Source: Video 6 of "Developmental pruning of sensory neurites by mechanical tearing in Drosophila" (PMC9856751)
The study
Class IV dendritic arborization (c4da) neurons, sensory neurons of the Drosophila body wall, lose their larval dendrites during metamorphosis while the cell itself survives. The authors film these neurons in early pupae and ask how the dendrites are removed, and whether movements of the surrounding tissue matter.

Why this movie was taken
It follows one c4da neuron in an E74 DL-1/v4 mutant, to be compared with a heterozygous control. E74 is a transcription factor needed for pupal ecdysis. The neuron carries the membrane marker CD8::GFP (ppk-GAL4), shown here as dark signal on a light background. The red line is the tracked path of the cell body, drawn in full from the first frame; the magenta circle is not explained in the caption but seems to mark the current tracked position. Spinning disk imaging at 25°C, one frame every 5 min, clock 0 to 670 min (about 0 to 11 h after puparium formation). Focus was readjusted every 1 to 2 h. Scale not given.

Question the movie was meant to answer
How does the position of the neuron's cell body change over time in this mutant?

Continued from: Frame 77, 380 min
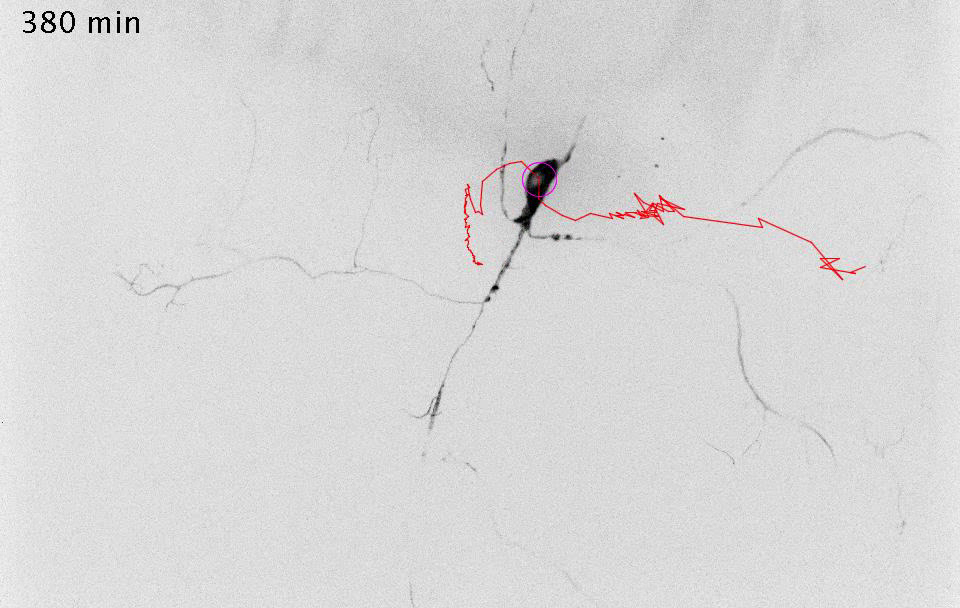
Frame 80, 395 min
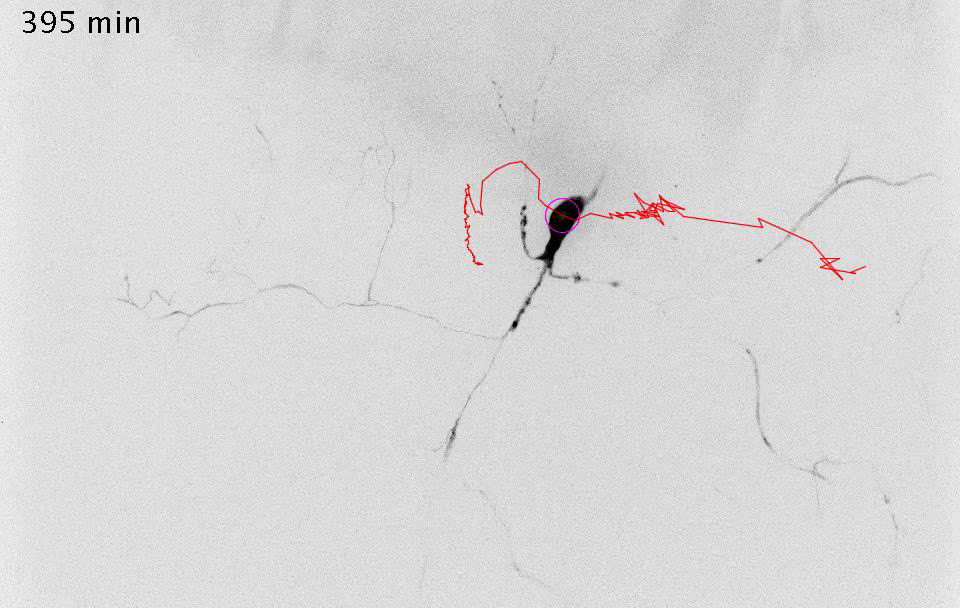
The body wall keeps rotating and shearing the arbor, but the axis of travel has changed. From 380 to 385 min the soma is carried almost straight away from its tapering-process end, then it also swings toward the severed-branch side. The far tips opposite that side, which lagged before, now keep up better, yet dendrites on the severed-branch side move roughly twice as far. Such graded motion still fits tissue deformation rather than crawling, with muscle or internal pressure the likely driver.

Beside the soma, the weakened proximal dendrite may be parting. Its inner CD8::GFP bead stays near the base while the outer one moves steadily away after 385 min, nearly tripling their spacing and leaving a faint link. Tissue strain could be drawing out a segment with failing cytoskeleton, though bead movement along the dendrite is also possible. The thin dendrite beside the soma becomes a sharply beaded row with little visible beyond. The pale centre of the soma fades too, so changing depth leaves both cuts unproven. The long opposite dendrite stays joined.

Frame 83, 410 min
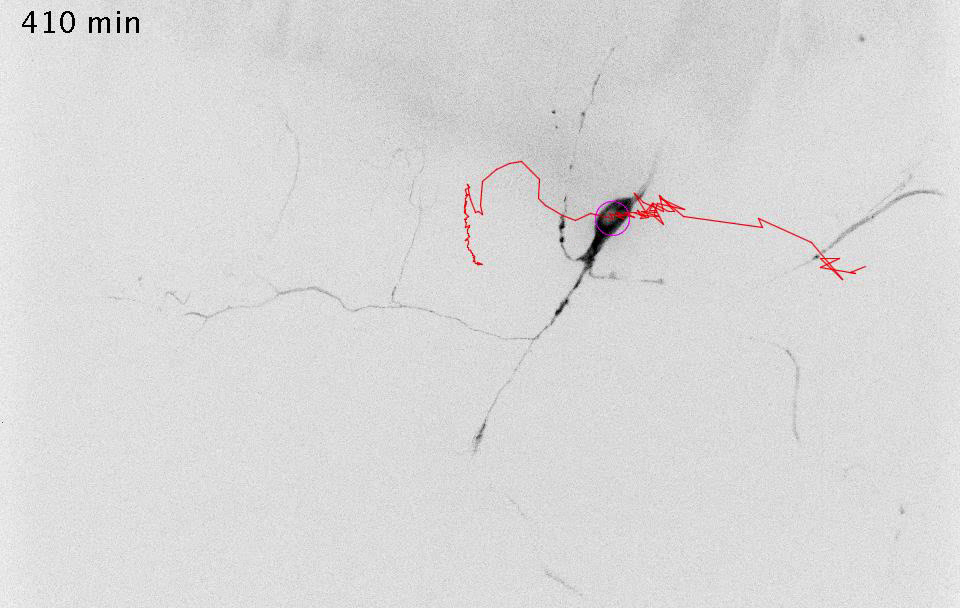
The body wall keeps shearing, and at 410 min it is carrying the neuron sideways toward the severed-branch side in steps that grow with each frame. The dendrites opposite move only about half as far as the soma. The soma also outpaces its own base, while dendrites nearer the tapering-process end move farthest and the lower arbor lags. The tissue is therefore probably sliding and turning unevenly, and the soma tilts with it.

The strained dendrite beside the base still looks close to severing. Its outer CD8::GFP bead draws farther from the inner one and becomes rod-like, but a faint trace remains between them at 410 min, so a thin tether may survive. On the dendrite toward the opposite side, the large swelling shifts toward the soma between 400 and 405 min, probably as membrane redistributes; the shaft beyond stays joined. The thin dendrite beside the soma again shows a beaded course well past its apparent end at 395 min, so that gap was largely focal; the soma's pale centre returns too.

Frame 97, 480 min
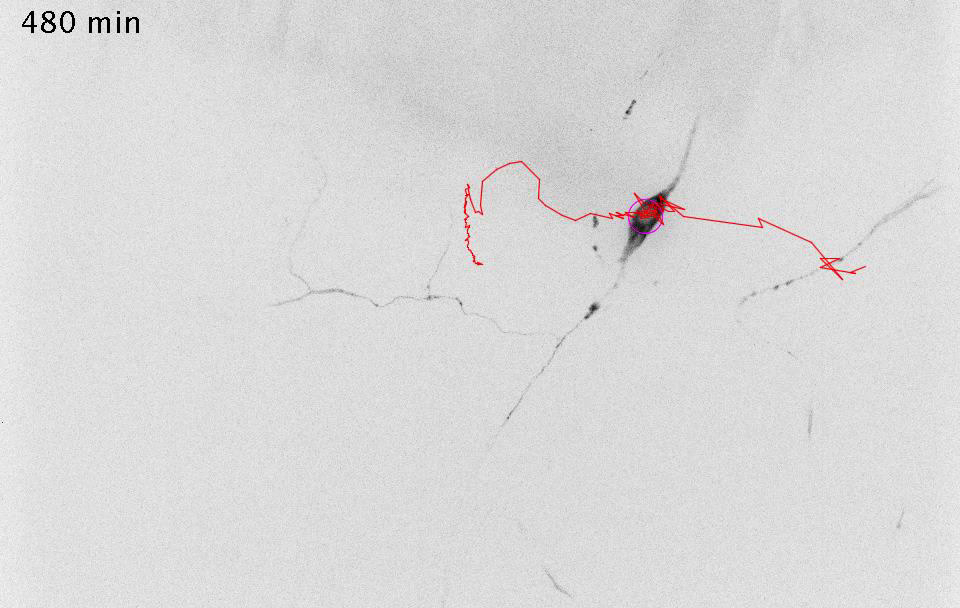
The body wall has nearly stalled, and pruning now dominates. The growing steps at 410 min did not continue: over 70 minutes the soma advances only about a third of its initial length toward the severed-branch side, in small irregular steps. Branch points on the opposite side keep pace and far dendrites on the severed-branch side follow most of the way, so the tissue shears less than before.

The primary dendrite on the severed-branch side appears to part from the soma at about 7.5 h, within the 6 to 12 h wild-type window for proximal severing (PMC7202059). Its inner and outer CD8::GFP beads keep a steady spacing to 430 min, then draw nearly twice as far apart by 455 min with no visible link, although both ends can still be seen. The stub fades to a punctum near the base, while the detached fork still joins its two daughter branches at 470 to 480 min.

The beaded dendrite on the other side of the soma breaks up too. Its outer beads separate from those beside the soma from 450 min and condense into a clump, and its curved link to the base fades after 435 min. On the main lower dendrite, swellings merge into one prominent bead by 470 min, and the shaft between it and the soma thins to a faint thread that is still traceable.

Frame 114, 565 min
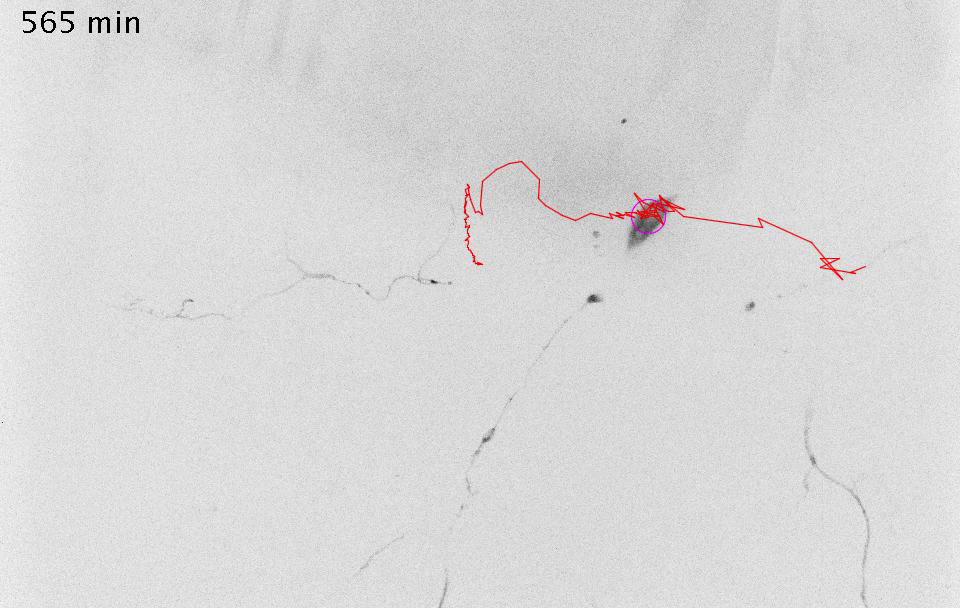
The neuron has now severed its main lower dendrite, at about 8.5 h. At 495 min a broken, faint thread still runs from the soma toward the large CD8::GFP bead. By 520 min the link has a gap holding a small punctum, and this gap persists while the soma and bead are both still visible, so focus alone is an unlikely cause. The punctum itself is gone by 555 min. The bead stays as a rounded cap on the detached shaft, with little recoil, so tension there was probably low.

The detached arbor is fragmenting too. The long opposite branch becomes dotted and loses its link to the fork by 520 min, and beads on the severed-branch side condense into one. Both probably reflect continued cytoskeletal breakdown.

The tissue also changes its motion. From about 500 min the soma swings back and forth, often by 15 to 20% of its initial length in 5 min, two to three times the earlier steps, yet it ends with almost no net travel. The cut falls as this swinging starts, but soma and bead move together at a nearly constant distance to about 545 min, so stretch between them is not seen at this sampling. In wild type, small random muscle twitches begin about 3 h before ecdysis (PMC8331185), a possible driver. The soma and tapering process blur by 565 min as distal dendrites enter focus, so their dimming does not show axon loss.

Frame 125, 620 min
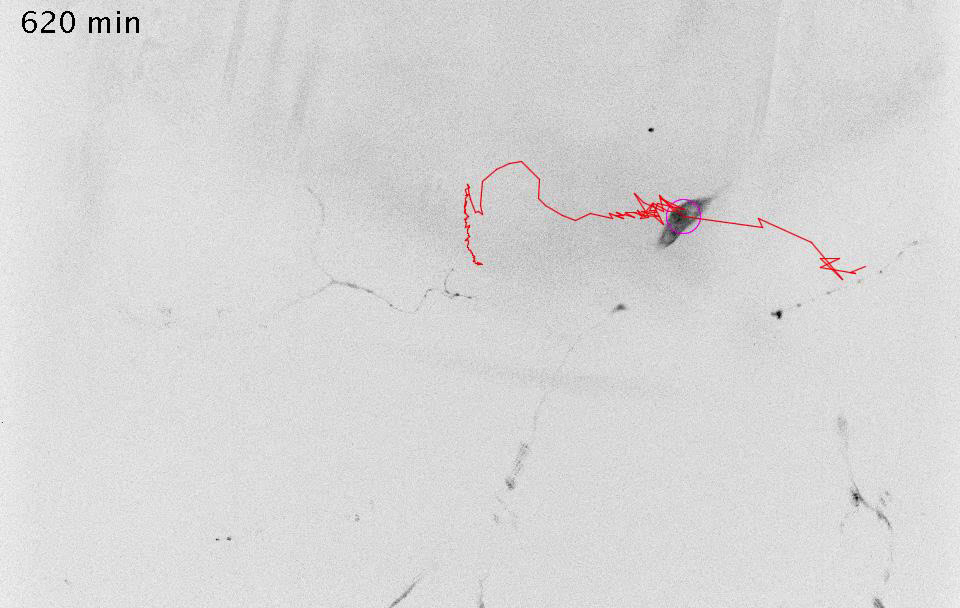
The body wall keeps swinging the neuron back and forth for most of this interval, then shifts as a whole at about 10 h. Until 615 min the soma moves by up to a quarter of its initial length between frames, with little net travel. By 620 min it, the detached CD8::GFP bead, the opposite branch and the debris have all stepped toward the severed-branch side and away from the tapering-process end. The lower arbor on the severed-branch side moves farther, and shafts beyond the soma appear striped or doubled, probably because the tissue moved during acquisition. Muscle contraction or a pressure pulse would fit.

The soma and cut bead mostly sway together, and their separation varies around its value from before the cut rather than widening, so there is still no sign of recoil. The remnants beside the soma were last seen at 580 min and stay missing when the soma sharpens, so they were probably cleared. The bead flattens, its shaft fades, and remnants on the severed-branch side form a dotted row, consistent with continuing fragmentation. The tapering process returns with the soma, confirming that its dimming was focal.

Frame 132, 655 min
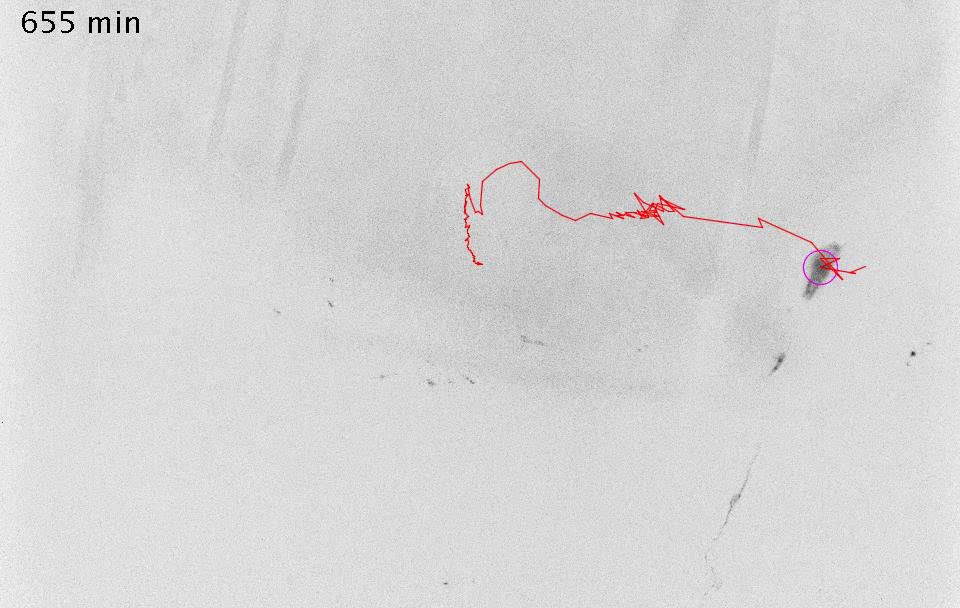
The body wall now makes its fastest movement of the movie, carrying the neuron toward the severed-branch side. The soma jumps about three quarters of its initial length by 625 min, pauses at 630 min, then advances again by 640 min, also heading away from its tapering-process end. Afterwards it swings back and forth, by up to a quarter of its length or more per frame, without clear net travel. Soma, cut bead and debris smear within single frames at 625 min, and the soma again at 635 to 640 min, so the motion is quick, as expected from muscle contractions or pressure pulses. Faint streaks over the animal, probably in the pupal case, barely move, which favours the body sliding inside its case over drift of the whole preparation.

The opposite arbor and debris travel along, while a lower shaft, if matched correctly, shifts farther than the soma. The soma and cut bead also change alignment, which fits turning. No attached lower dendrite is visible during this motion, so it comes after the main cut. The opposite arbor is reduced to puncta at 655 min; fragmentation may contribute, but so rapid a loss is probably largely focal. The comparison with wild-type ecdysis needs the control.

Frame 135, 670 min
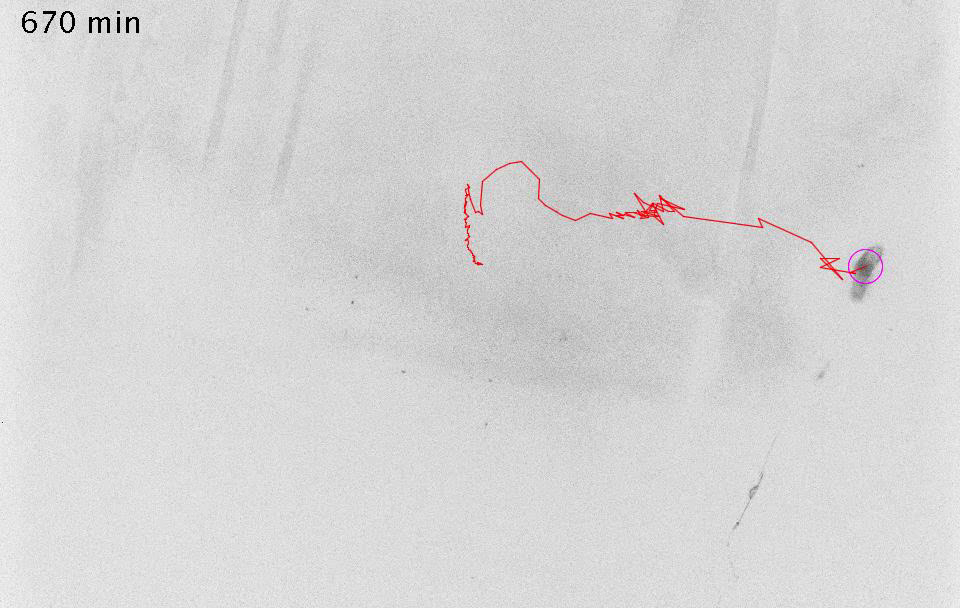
The body wall makes one more quick shift toward the severed-branch side, again as a step rather than a steady drift. Most of the soma's displacement comes by 660 min; it barely shifts to 665 min, then advances a little by 670 min. The cut CD8::GFP bead travels about as far as the soma, whereas the lower shaft and the matchable debris on the opposite side move only about half as far or less. The faint case streaks hardly move, so the body is probably still sliding and deforming inside its case, through muscle contraction or internal pressure.

The cut bead and several puncta dim sharply by 660 min while the soma also blurs, so focus explains this better than sudden clearance. The soma persists without a visible attached lower dendrite; axon survival cannot be judged.

Over 11 h, tissue motion came in bouts. The main lower cut came when net travel was small but the soma had begun to swing back and forth, so it did not fall in a truly quiet spell. Whether E74 loss reduced or delayed the motion needs the control.

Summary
This class IV neuron removes its larval dendrites while the surrounding body wall carries it. Until about 325 min the tissue drifted slowly toward the neuron's tapering-process end. After a brief reversal it sheared and turned, moving the soma quickly toward the severed-branch side by 410 min. Travel nearly stalled until about 495 min, gave way to back-and-forth swings with little net gain until about 615 min, then resumed in abrupt steps to 670 min. Shared but uneven displacement of dendrites and debris argues for passive transport, probably by muscle or internal pressure.

CD8::GFP beading, probably reflecting local cytoskeletal breakdown, began in a thin side branch by 180 min. That branch parted by about 240 to 265 min and collapsed by 315 min. Primary dendrites swelled and thinned from about 300 min. On the severed-branch side, the primary's link to its fork thinned sharply between 385 and 400 min, during the shear, and its two ends drew apart between 430 and 455 min. The main lower dendrite was cut between 495 and 520 min, then fragmented. These primary cuts lie within the 6 to 12 h wild-type window (PMC7202059). The soma persisted; axon survival is unproven.

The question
The soma moved in bouts, not steadily. It crept between 0 and 340 min (compare 0, 140 and 340 min), travelled much farther between 340 and 410 min, swung with little net travel from about 500 to 615 min, and jumped again from 620 to 670 min. It ended roughly three to four of its initial lengths away, mostly toward the severed-branch side.

The heterozygous control film of the same study shows a similar slow drift to about 330 min and then a sideways excursion, so these early phases are not specific to the mutant. The films differ later. From about 500 min the control soma makes occasional steps longer than itself within 5 min, and by 570 to 585 min steps of about two lengths or more. In this mutant, no 5-min step exceeds about three quarters of a length, and the fast steps start only at 620 min. A film with CCAP neurons ablated also lacks steps much above one length. This fits weaker or later ecdysis motion without E74. But each film is one animal, with no scale or depth, and recording stops near 11 h, before the usual ecdysis near 12 h (PMC8331185), so delay cannot be separated from loss.

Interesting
1. Primary dendrites may separate under different mechanical conditions. The severed-branch-side primary lost most of its visible link during the shear, but its ends drew apart only in the stall that followed. The lower dendrite parted as the soma began to swing, while soma and detached bead kept a nearly constant distance. Tissue strain may weaken a dendrite well before it separates. Confidence is moderate for the lower cut and low for the other, because focus changed. Faster volumetric imaging with tissue landmarks, and blocking muscle activity, would test this.

2. The elongated soma became shorter, mostly between about 140 and 290 min, before the fast movement. It did not widen, so this is not simple rounding up. It might withdraw its ends as dendritic tension or its cytoskeleton is lost, but tilt or the tapering ends leaving focus could look the same. Confidence is low. Three-dimensional soma measurements with a microtubule marker, including neurons whose pruning is blocked, would help.

3. The weakly labelled neighbour at the dendrite base, visible to about 245 min, is no longer seen by 285 min. It could be another sensory neuron with low ppk-GAL4 activity that dies during metamorphosis, but the strongly labelled body fades over the same period, so loss of focus is more likely. Confidence is very low. A cell-type marker with a caspase reporter would distinguish these.

